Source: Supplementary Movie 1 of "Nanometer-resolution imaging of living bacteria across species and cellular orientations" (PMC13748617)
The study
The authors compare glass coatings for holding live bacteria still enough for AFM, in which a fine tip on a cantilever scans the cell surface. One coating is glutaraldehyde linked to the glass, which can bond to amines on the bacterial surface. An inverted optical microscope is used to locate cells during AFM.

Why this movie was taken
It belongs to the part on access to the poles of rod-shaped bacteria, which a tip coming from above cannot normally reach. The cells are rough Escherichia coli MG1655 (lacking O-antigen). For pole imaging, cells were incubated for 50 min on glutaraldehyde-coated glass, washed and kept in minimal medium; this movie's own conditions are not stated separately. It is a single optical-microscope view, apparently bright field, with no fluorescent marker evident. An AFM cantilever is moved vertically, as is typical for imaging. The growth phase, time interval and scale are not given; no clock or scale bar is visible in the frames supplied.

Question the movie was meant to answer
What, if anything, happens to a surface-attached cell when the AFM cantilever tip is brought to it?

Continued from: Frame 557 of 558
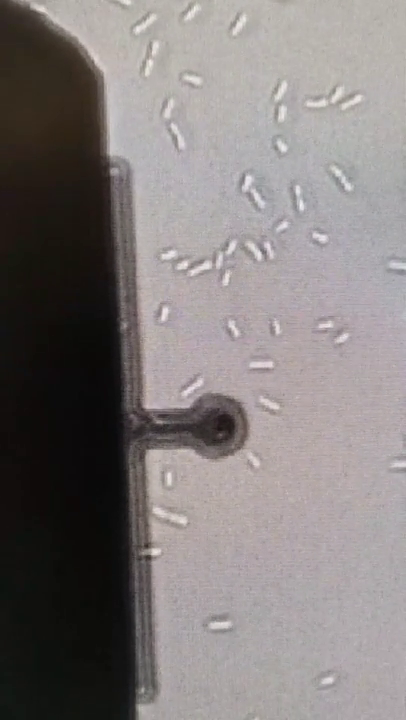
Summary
E. coli* MG1655 cells keep their rod shape through a stiff peptidoglycan wall under turgor, and glutaraldehyde on the glass can bond to amines on their envelope. Flat rods have a long contact line for such bonds, whereas an upright rod relies on one small polar cap. At frame 1 most cells lie flat, and one round cell is a rod standing on its pole, as its later shape shows. The record is blank at frames 18–31, and when it resumes the probe is in focus over that cell. The tip then sweeps back and forth over a fixed range, about 30 frames per cycle, as in scanning. The cell stays put until about frame 116. Between frames 117 and 123 it is shifted in the sweep direction by about a quarter of a flat rod's length. Its outline lengthens slightly by 352–356. Between 361 and 368 it is pushed sideways and dims, and at 410–449 it shows as an oblique streak about twice as long as wide. Between 450 and 467 it swings toward the lever's neck. It is then a short, variable bar, clearly oblique again at 532–536. Flat rods kept their places and angles throughout. No clock is visible, so times are frame numbers only.

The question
The movie answers this. The scanning tip dislodges the pole-attached cell from its upright pose and reveals its rod shape. The clearest evidence is the comparison, at the same tip position, of the round point before frame 117, the shifted point after 124, and the oblique streak at 410–449. Contact is inferred from the timing, since each lasting change follows a pass of the tip over the cell while the flat neighbours stay fixed. The cell is not carried away: it remains within half a rod length of its first site, so some bonds probably still tether it. The force is not reported, the moment of contact is hidden by the lever, and wall or membrane damage could go unseen. Whether the rod ends fully flat is also uncertain, because its visible length is only about half that of a typical flat rod.

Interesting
First, the cell yields in stages, not at once: several sweeps pass without visible effect, then it shifts, then it leans and changes side. Bonds at the polar cap may break one by one, or the cap may act as a flexible hinge. I am confident of the stages but not of the cause; recording tip force together with side-view or membrane-dye imaging, at several bonding times, would separate these.

Second, the same sweeps leave every flat rod followed unmoved. Contact length and height probably both matter: a standing rod meets the tip first and works as a lever on a small footprint. Scanning upright and flat cells at the same known force, or short and long upright cells, would test which matters more.

Third, no flat rod visibly swivels or swims away, although MG1655 is commonly motile. Bonds along the side could overcome flagellar thrust, or the motors could be inactive. In other work, *E. coli* on glutaraldehyde-treated glass was held still and still divided [PMC6137044], so immobility need not mean death. A motor mutant and a membrane-potential dye would help show which applies here.

